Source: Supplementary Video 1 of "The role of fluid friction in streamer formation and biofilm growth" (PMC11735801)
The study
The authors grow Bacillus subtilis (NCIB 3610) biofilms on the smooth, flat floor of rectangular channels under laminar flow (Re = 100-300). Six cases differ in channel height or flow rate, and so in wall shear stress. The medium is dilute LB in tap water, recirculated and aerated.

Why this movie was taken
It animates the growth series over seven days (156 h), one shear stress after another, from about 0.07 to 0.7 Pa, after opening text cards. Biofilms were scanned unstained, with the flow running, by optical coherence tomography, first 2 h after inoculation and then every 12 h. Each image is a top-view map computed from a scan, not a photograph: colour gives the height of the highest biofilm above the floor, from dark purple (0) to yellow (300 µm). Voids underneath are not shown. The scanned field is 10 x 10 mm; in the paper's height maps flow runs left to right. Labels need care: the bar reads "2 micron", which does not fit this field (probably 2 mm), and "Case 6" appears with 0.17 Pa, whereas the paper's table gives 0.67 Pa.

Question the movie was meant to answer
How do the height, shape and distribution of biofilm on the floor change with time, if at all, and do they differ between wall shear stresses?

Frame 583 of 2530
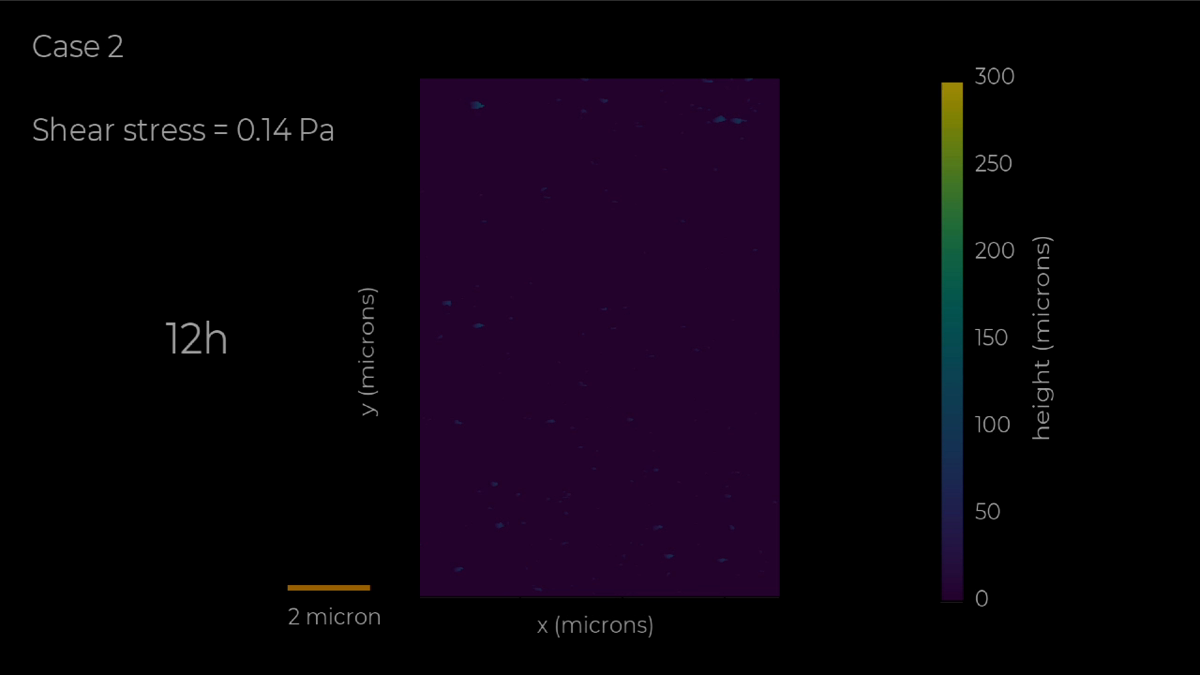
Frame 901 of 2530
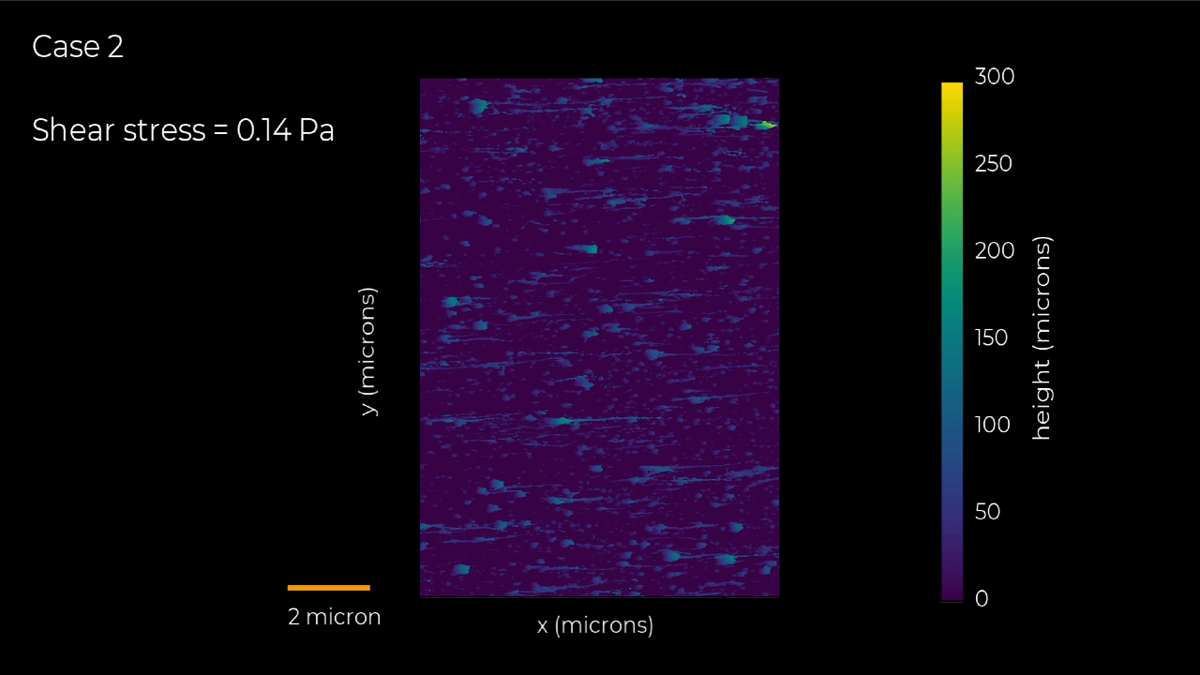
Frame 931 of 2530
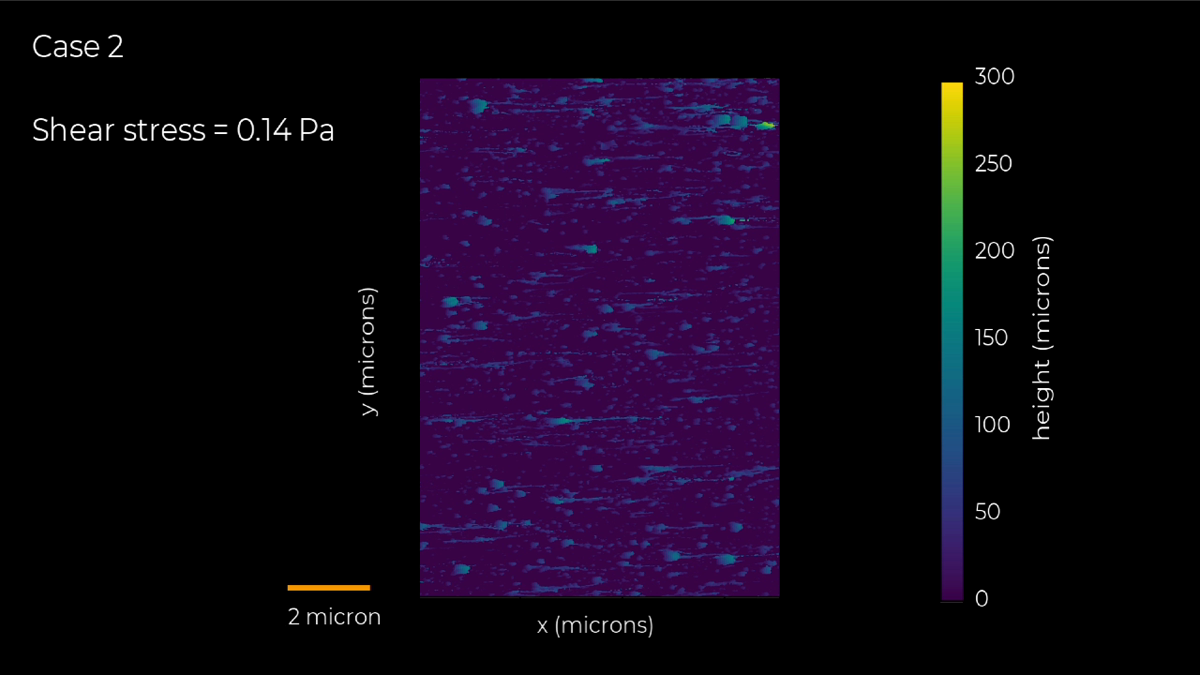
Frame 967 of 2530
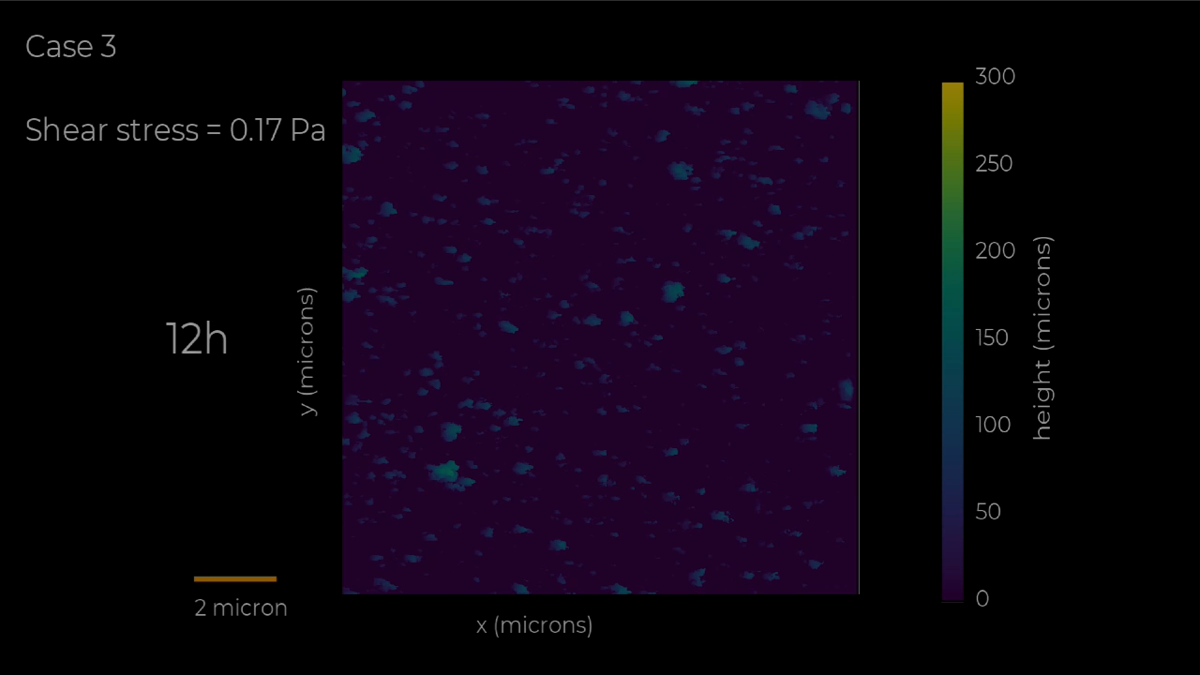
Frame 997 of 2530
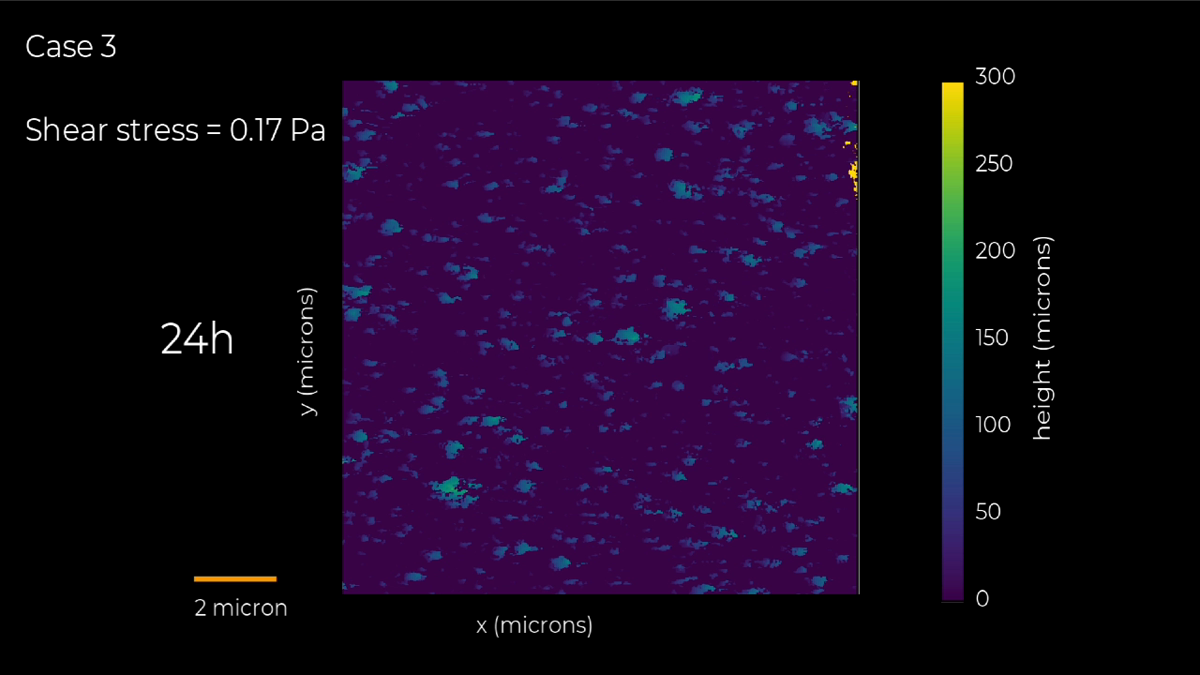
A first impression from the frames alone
Two growth modes alternate between cases instead of following shear stress. Seen: the biofilms at 0.14, 0.27 and the sixth case (labelled 0.17, probably 0.67 Pa) start sparse, then build long streamers. Those at 0.17 and 0.34 Pa start with many compact microcolonies, stall until about 84 h, restart by 96 h and show few or no long floor streamers. The 0.07 Pa case combines a dense start with streamers. Inference: a second variable may select between a compact, streamer-poor mode and a streamer mode. Candidates are channel height, flow rate (nutrient supply), inoculum batch or runs made side by side. Compact founders may also differ in matrix state, for example settled aggregates against cells that matured in place. Shear would then mainly set final height and cover. One run per stress means coincidence is possible.

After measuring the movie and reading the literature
Two biofilm shapes, unsorted by shear; cause untested
Of six single channels shown, four grew biofilm with long downstream tails and two stayed as compact lumps, an order that does not follow shear stress, but with one channel per condition the cause cannot be told, and the lumpy biofilms' sudden restart at 96 hours coincides with a change in how all three displayed high-flow channels were scanned.

The test that would settle the cause cannot be run: the paper shows one channel per condition, so I cannot see whether replicates differ in tails. What follows holds for six channels only.

Two styles of biofilm are there. In 4 of 6 final maps (cases 1, 2, 4, 6) the biofilm is stretched along the flow about threefold; in 2 of 6 (cases 3, 5) only 1.5-1.7-fold. Patch size does not explain it: 0 of 70 larger patches in case 3 are more than three times longer than wide, against 51% of 37 and 61% of 38 in cases 2 and 4. Case 5 gains a few short tails. Case 6, at the highest shear, is clearly tailed, so shear does not order the forms.

Nor does channel height or flow rate alone. Their combination fits all six, but as an after-the-fact rule resting on two channels. I lean, at about even odds, to channel or loop history. The paper reports one channel with 3.5 times its siblings' coverage, and related work found streamers best visible in single cells of a condition. Evidence is mixed: replicate-mean coverage at day 1 does not repeat the movie's sparse/dense order, but replicate-mean thickness at 12 h does. Matrix state and aggregate seeding were not measured.

The 'stall and restart' needs correcting. Case 5 is flat from 24 to 84 h, case 3 loses cover and then is flat, and case 6, at the same flow rate, keeps growing; tailed cases 1 and 2 also plateau. At 96 h all 3 high-flow channels step up. In that step the across-flow spacing of colonies shrinks by 2.3-3.4 parts per thousand in 3 of 3 high-flow and 0 of 3 low-flow channels. Anchored colonies should not shift scale together, so scanner, tilt or processing probably changed. How much of the step this made is untested. Against a purely instrumental step: case 5 had an opposite scale change at 12-24 h; near-universal enlargement also occurs in low-flow channels during ordinary growth; rim gain is isotropic only in case 3; and cover continues to rise later. I put at least a partial instrumental share at 65%.

The same step is visible in the paper's high-flow replicate means, and the maps are printed as Supplementary Figs 3-8. The text compares two tailed cases and does not discuss tail-poor ones in the passages read. Figs 2 and 3 and Supp Figs 15-16 were not opened. What remains new is small: a measured split in 2 of 6 channels and a scanning change that affects how day 4 should be read.

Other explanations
A. Flow rate interacting with channel height (high Q in the 2 and sqrt2 mm channels gives compact colonies). For: fits 6 of 6 channels. Against: it is a two-channel, after-the-fact rule; case 6 at the same Q and highest shear is strongly tailed, so flow rate or its 27 C temperature alone is excluded as the sole rule. About 25%.
B. Cases 3 and 5 shared a loop or were seeded by settled aggregates. For: both dense at 12 h and flat before 96 h. Against or untested: loop unknown; case 1 starts nearly as dense as case 5 (2.5 against 2.9%) yet builds tails; no matrix or cell data. About 15%.
C. Real biological restart at 96 h (medium, nutrient or temperature change) as the sole cause of the step. For: all three high-Q replicate means step between day 3.5 and 4; universal enlargement is normal in real growth; rise continues afterwards. Against: the simultaneous geometry change. A maintenance visit could cause both. About 30%.
D. Tails in cases 3/5 exist but move or are too faint for OCT. For: streamers are intermittently visible. Against: seen in case 6 at the same Q and higher shear. About 10%.
E. Colour-map or sampling artefact makes the split. Against: same scale, area-matched patches differ. Below 5%.

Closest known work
Nearest opened: PMC9699539 (Gierl 2022, passages): B. subtilis in 10 parallel flow cells by OCT at 0.05 and 0.27 Pa; streamers 'best visible' in E3 FC 8 and E4 FC 9, FC 9 of E4 differs from its siblings, replicate scatter can equal condition differences. Same: elongated growth in some nominal replicates only. Differs: iron varied, smaller channels, no synchronous step. Left as new here: only the area-matched measurement that 2 of 6 channels are tail-poor out of shear order, and the scan-geometry change at 96 h.
PMC11735801 (source, opened): same data; see the source-paper field.
PMC7113294 (Gierl 2020, passages): 24 B. subtilis flow cells under one condition, differences largest when young, unpredictable outliers. No tail comparison in passages read.
PMC9380405 (Chun 2022, passages): early streamers on flat surfaces at the highest shear, regardless of species and surface tested; suggests shear promotes streamers. No compact mode in passages read.
PMC4774936 (not opened, abstract opening only): simulated fate depends on the initial shape of a settled aggregate; a lead only.

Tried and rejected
Shear, H or Q alone as the sorter: none separates the forms (a check with). Patch size as the cause of elongation: rejected by area matching. Direction of new growth: does not separate the forms, lateral growth dominates in the tailed control too. Repeated frames as the cause of the stall: rejected, maps differ at each step (mean 0.57-1.17 um over 60-84 h). Patch enlargement as proof of an instrument change: dropped, because low-flow growth gives the same. X-scale as a test of geometry: unreliable in tailed fields (case 2 gives +1.60 then -1.78 per thousand), so only y-scale is used. In cases 1, 2, 4 only five steps were fitted, plus none in early sparse maps; case 6 before 60 h has too few patches. Timing was taken from map changes because labels seem to change up to 5 frames away from the maps (inferred).

